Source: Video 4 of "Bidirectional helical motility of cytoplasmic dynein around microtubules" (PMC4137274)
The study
The authors use purified motors in vitro, with no cells, to track cargo transport in three dimensions. A microtubule is suspended as a 'bridge' between two surface-immobilised 2 µm polystyrene beads, so that a motor-coated bead is not blocked by the coverslip.

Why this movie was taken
It is the example for full-length yeast (S. cerevisiae) dynein; other movies show kinesin-1 or truncated dynein. GFP-tagged dyneins are attached to a 0.5 µm cargo bead through anti-GFP antibodies. An optical trap brings the bead to the bridge and is turned off once it binds and starts to move; ATP is 1 mM. Microtubules are porcine tubulin, probably GMP-CPP-stabilised. Single bright-field panel, 100 ms per frame, printed clock 0.0 to 37.4 s. In-plane position gives x and y; brightness of the cargo bead centre reports height (brighter as z increases from -250 to +250 nm). The caption does not say whether a fluorescent microtubule image is superimposed, as in Video 1. Scale bar length is not stated.

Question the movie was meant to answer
What path does the cargo bead take relative to the microtubule while full-length dynein carries it?

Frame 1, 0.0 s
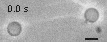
Full-length yeast dynein is a two-headed AAA+ motor that uses ATP hydrolysis to walk toward the microtubule minus end, gripping tubulin through a small binding domain at the tip of each stalk. In other single-molecule work its steps are irregular in size and include sideways moves between protofilaments, whereas kinesin-1 mostly follows one protofilament. Here several dyneins can probably engage from one 0.5 µm cargo bead, and the suspended microtubule leaves its whole circumference open. The experiment asks whether their combined stepping carries cargo straight along the microtubule or around it as well, with left-right displacement read in the plane and height read from the brightness of the bead centre.

At 0.0 s the two 2 µm beads anchor the bridge, and a faint bright line between them probably marks the microtubule, spanning roughly 8 to 9 µm by comparison with the beads. Its polarity cannot be seen. The cargo is not yet certain: a small dark body sits just beyond one anchor, off the span, and a smaller bump touches that same anchor's edge on the bridge side. Either is near the expected cargo size, and only directed movement will identify it. One frame shows neither stepping nor whether the trap is off.

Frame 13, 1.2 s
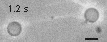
The cargo bead is probably already at the microtubule and comes into view by changing height, rather than arriving from elsewhere. The bridge looks empty until a small bright patch shows on it at 0.7 s. At 0.9 s a faint dark spot follows at the same place along the filament, and from 1.2 s a compact dark body stays there. It is near the expected size of the 0.5 µm bead when judged against the 2 µm anchors, so it is a better cargo candidate than the two bodies near the anchor, which have not moved.

Because a brighter centre reports higher z, bright, faint, then dark fits a bead that starts near the height where its contrast cancels and swings low. The position along the filament hardly changes, as expected if dyneins already hold it on short linkages and thermal motion or sidestepping turns it about the filament. Late delivery by the optical trap is less likely but not excluded, because the early signals are weak. Neither motor attachment nor trap release can be seen; sustained travel along the microtubule would be the evidence that dynein is carrying it.

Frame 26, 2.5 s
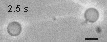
The cargo bead swings from one side of the microtubule to the other while staying low. It is dark on the filament line or slightly to its clock side through 1.9 s, fades into the background at 2.0–2.1 s, then reappears dark on the opposite side, away from the clock. The shift is about 0.3 µm in some 0.3 s, near 0.9 µm/s.

That is fast for a 0.5 µm bead but small at the tubulin surface. The bead's centre sits roughly 0.3 µm from the axis and the microtubule is only 25 nm wide, so turning the bead by about one radian needs only some 13 nm of sideways motion, two or three protofilaments. Dynein sidestepping, thermal swinging on the linkages, bending of the bridge, or a brief release and rebinding could each do it. Dark on both sides suggests a passage beneath the filament, though the brief fading leaves the route open. The bead also ends about 0.25 µm closer to the anchor bearing the bump, much of it gained during the same jump, so this is not yet evidence of directed transport.

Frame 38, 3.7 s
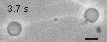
Dynein is now probably carrying the cargo bead along the microtubule. The bead creeps toward the bump-bearing anchor by about 0.2 µm in 1.2 s, small but mostly progressive. That is roughly 0.15 µm/s, judged against the 2 µm anchors, close to yeast dynein's speed in other work and much slower than the earlier sideways swing. If dynein is driving it, the microtubule's minus end lies toward that anchor.

After a small shift farther from the filament by 2.7 s, the bead keeps to the same side, its centre about 0.25 µm from the line. This fits a 0.5 µm bead held beside the microtubule by short linkages. The reduced sideways wandering suggests a firmer hold, perhaps with more than one dynein engaged, though motor number cannot be seen. The bead centre stays dark with only slight flicker, so no clear height change or circling appears. A longer run is needed to exclude slow drift.

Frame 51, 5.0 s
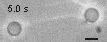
The cargo bead is probably rising while still held beside the microtubule, because it fades in place without drifting off. It stays dark on the side away from the clock through 4.1 s, weakens by 4.4 s, is barely visible at 4.6 s and by 5.0 s is if anything slightly brighter than its surroundings, at the same place. Since a brighter centre reports higher z, it has probably climbed the flank through the level where its contrast cancels. Detachment remains possible; only its clear return near the same place would exclude it.

Taken with the earlier swing, the bead has gone from low on or near the filament line, to low on the away side, to a higher level on that side. That is progress around the microtubule in one sense, within reach of a few protofilament shifts by dynein, although thermal swinging could do the same.

The bead makes almost no progress along the filament before fading, which weakens my case for steady transport: dynein may be pausing, or the earlier creep was partly wander.

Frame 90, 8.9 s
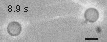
Dynein has kept its hold on the microtubule, and the cargo bead probably reverses its sense of travel around it. The bead's centre shows bright at 5.2–5.9 s, about 0.2 µm from the line on the side away from the clock, so it had risen there. By 6.2 s it is dark on that same flank, so it has most simply dropped back down the way it came. Its return near the same place makes the detachment I left open at 5.0 s unlikely.

From 6.3 s the bead, still dark, shifts from the away flank onto the filament line by 7.2 s, which puts it beneath the microtubule. It stays low through 8.6 s with a partial fade near 8.2 s, and from 8.9 s it is a bright spot on the line or slightly to its clock side. It has therefore probably passed under the filament and climbed to the top by the clock flank. Half a turn needs only about 40 nm of sideways motion at the tubulin surface, within dynein's reach, though thermal swinging could contribute, especially to the fast drop near 6 s.

The bead gains about 0.25 µm toward the bump-bearing anchor, with almost none after 7.0 s, so here it goes around more than along.

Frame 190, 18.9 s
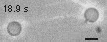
Dynein carries its cargo along and around the microtubule together, and the bead completes about one full turn. Its bright centre stays on top until about 10.7 s, then moves to the side away from the clock, still paler than the background through 13.1 s. It turns dark on that same flank at 13.3–13.7 s and is dark back on the line at 14.1–14.5 s. High, down the away flank and beneath again continues the climb seen from 6.3 to 8.9 s in one sense. From low on the away flank at 6.3 s to the same place at 13.4 s, the turn takes about 7 s and 0.5 µm of advance.

The study's kinesin-1 and truncated-dynein movies captioned left-handed loop in this sense relative to their travel, and those captioned right-handed loop the other way. This turn is therefore probably left-handed and the shorter rotation before 6 s right-handed. An ordered passage through every position fits sidestepping better than random swinging.

Between 14.6 and 17.3 s the bead's contrast is near its cancelling point, with brief pale moments on the clock side, before it is dark on the line at 17.9–18.3 s and weakly dark at 18.9 s. It probably rocks on the lower clock flank, though a quick turn there cannot be excluded. It gains about 1 µm between 8.9 and 18.3 s, near 0.1 µm/s, a typical yeast dynein speed in other work, toward a probable minus end at the bump-bearing anchor.

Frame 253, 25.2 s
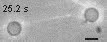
Dynein brings its cargo back to the top of the microtubule and then carries it mainly along, holding it high for several seconds instead of circling steadily. The bead stays faintly dark through 20.3 s, on the line or slightly to the side away from the clock. At 20.4 s its centre is bright, on the clock side of the line, and it remains bright through 25.2 s. From 21.0 s it creeps about 0.25–0.3 µm toward the bump-bearing anchor in 4.2 s, near 0.07 µm/s. Successive positions all shift the same way, strengthening the case for motor-driven transport toward a minus end at that anchor.

The bead was last low under the filament and reappears high, slightly to the clock side, so the shortest route is up the clock flank. That would repeat the climb that ended at 8.9 s and continue the same sense of rotation, but the change from low to high takes only a few tenths of a second or less, so the route is not seen and a thermal swing is possible. By 25.2 s the bead has settled onto the line without losing height. Such a pause at one height after a full turn does not fit a fixed-pitch helix, and suggests that sidestepping is loosely coupled to forward stepping.

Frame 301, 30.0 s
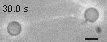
Dynein is carrying its cargo along the microtubule with little sign of circling, and its pace is uneven. The bead's bright centre moves about 0.5 µm toward the bump-bearing anchor in 4.8 s, averaging near 0.1 µm/s. It barely advances until 26.8 s, then covers roughly 0.3 µm between 28.4 and 30.0 s. Repeated displacement in one direction makes slow drift an unlikely cause and strengthens the case for a minus end at that anchor. Irregular steps, brief pauses or several dyneins pulling against one another could produce the slow and fast phases, though the bead's wander on its linkages adds uncertainty.

The centre stays bright throughout and keeps within about 0.1 µm of the filament line, so the bead has probably ridden on top for nearly 10 s. Over that time it has gained some 0.8 µm, more than the 0.5 µm of advance that accompanied its earlier full turn. Dynein can therefore make sustained forward progress without a matching turn, further evidence against a fixed-pitch helix.

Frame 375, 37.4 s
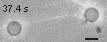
Dynein continues to carry its cargo toward the bump-bearing anchor, pausing and then resuming, with no further circling. The bead's bright centre hardly advances from 30.0 to 33.0 s, then gains about 0.4 µm by 37.4 s, near 0.1 µm/s, and is still more than 1 µm short of the anchor's edge. It stays high but shifts 0.1–0.2 µm toward the clock side at 31.5–33.5 s and again near 34.3 s, then is back on the line by the end. Each excursion comes with little loss of height and reverses, so it fits thermal swinging on the linkages, or sidesteps that are quickly undone, better than a committed turn. Slight dimming after 36 s may reflect a small descent, though the anchor's bright halo lowers contrast here.

The bead has gained about 2.5 µm since 8.9 s without letting go. Its path combines a partial rotation in one sense, a reversal near 6 s, about one full turn in the other sense by 14 s, and a final 17 s of nearly straight travel on top. Turning and forward stepping are therefore loosely coupled in dynein, and the direction of turning is not fixed.

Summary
Purified yeast dynein uses ATP to walk toward the microtubule minus end. On a suspended filament, its sideways steps can swing a 0.5 µm bead around the track. The bead's centre sits roughly 0.3 µm from the axis, so small sidesteps become large excursions.

Weak signals at 0.7–0.9 s suggest the bead was already at the filament before it became clear at 1.2 s. It crossed to the side away from the clock by 2.2 s, rose on that flank to a high position at 5.2–5.9 s, and dropped back down it by 6.2 s. It then passed beneath the filament, was on top from 8.9 to 10.7 s, came down the away flank by 13.4 s and was underneath again at 14.4 s. After several seconds at weak contrast or low, it returned to the top at 20.4 s and travelled nearly straight to the end, with slow phases before 26.8 s and at 30–33 s.

Between 2.5 and 37.4 s the bead gained about 3 µm, averaging about 0.09 µm/s. This steady direction supports transport by dynein and a minus end toward the bump-bearing anchor. Motor number and trap release were never visible.

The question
The movie answers this largely. Dynein carries the bead persistently in one direction along the microtubule while its angular position changes in both senses. From 1.2 to 5.9 s the bead makes about half a turn, from low near the line, through the away flank, to high. It then reverses, and from 6.3 to 13.4 s makes one full turn the other way (low on the away flank, beneath, on top, down the away flank), about 0.5 µm of advance per turn. Compared with the study's movies whose handedness is captioned, the first part is probably right-handed and the full turn left-handed. From 20.4 s the bead advances some 1.2 µm without turning. The path is an irregular, bidirectional helix of variable pitch, not a fixed one. This agrees with later papers describing the cytoplasmic dynein bead assay as bidirectional helical movement (PMC9537190). Weak contrast at 14.6–17.3 s and the sudden rise at 20.4 s leave the total turn count uncertain, and the faint line may not mark the axis exactly.

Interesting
1. The bead reversed its sense of rotation near 6 s without losing its hold. With few dyneins engaged, chance sidesteps to left or right may dominate; a thermal swing could also explain the quick drop. The reversal is moderately clear, its cause unknown. Varying motor density, and tracking beads without nucleotide, would separate these.

2. Cargo switched from turning to nearly straight travel after 20.4 s. More dyneins may have engaged, or the filament may be stiffer nearer its anchor. The change is clear, its cause unknown. Comparing runs at mid-span with runs near anchors would test the second idea.

3. Forward motion was uneven, nearly stopping at 7–8.5 s while the bead moved from beneath toward the top, and again before 26.8 s and at 30–33 s without turning. Dyneins may pull against one another, or single motors may pause; bead wander makes me unsure. Single-motor beads and higher-precision tracking would show whether pauses coincide with sideways moves.

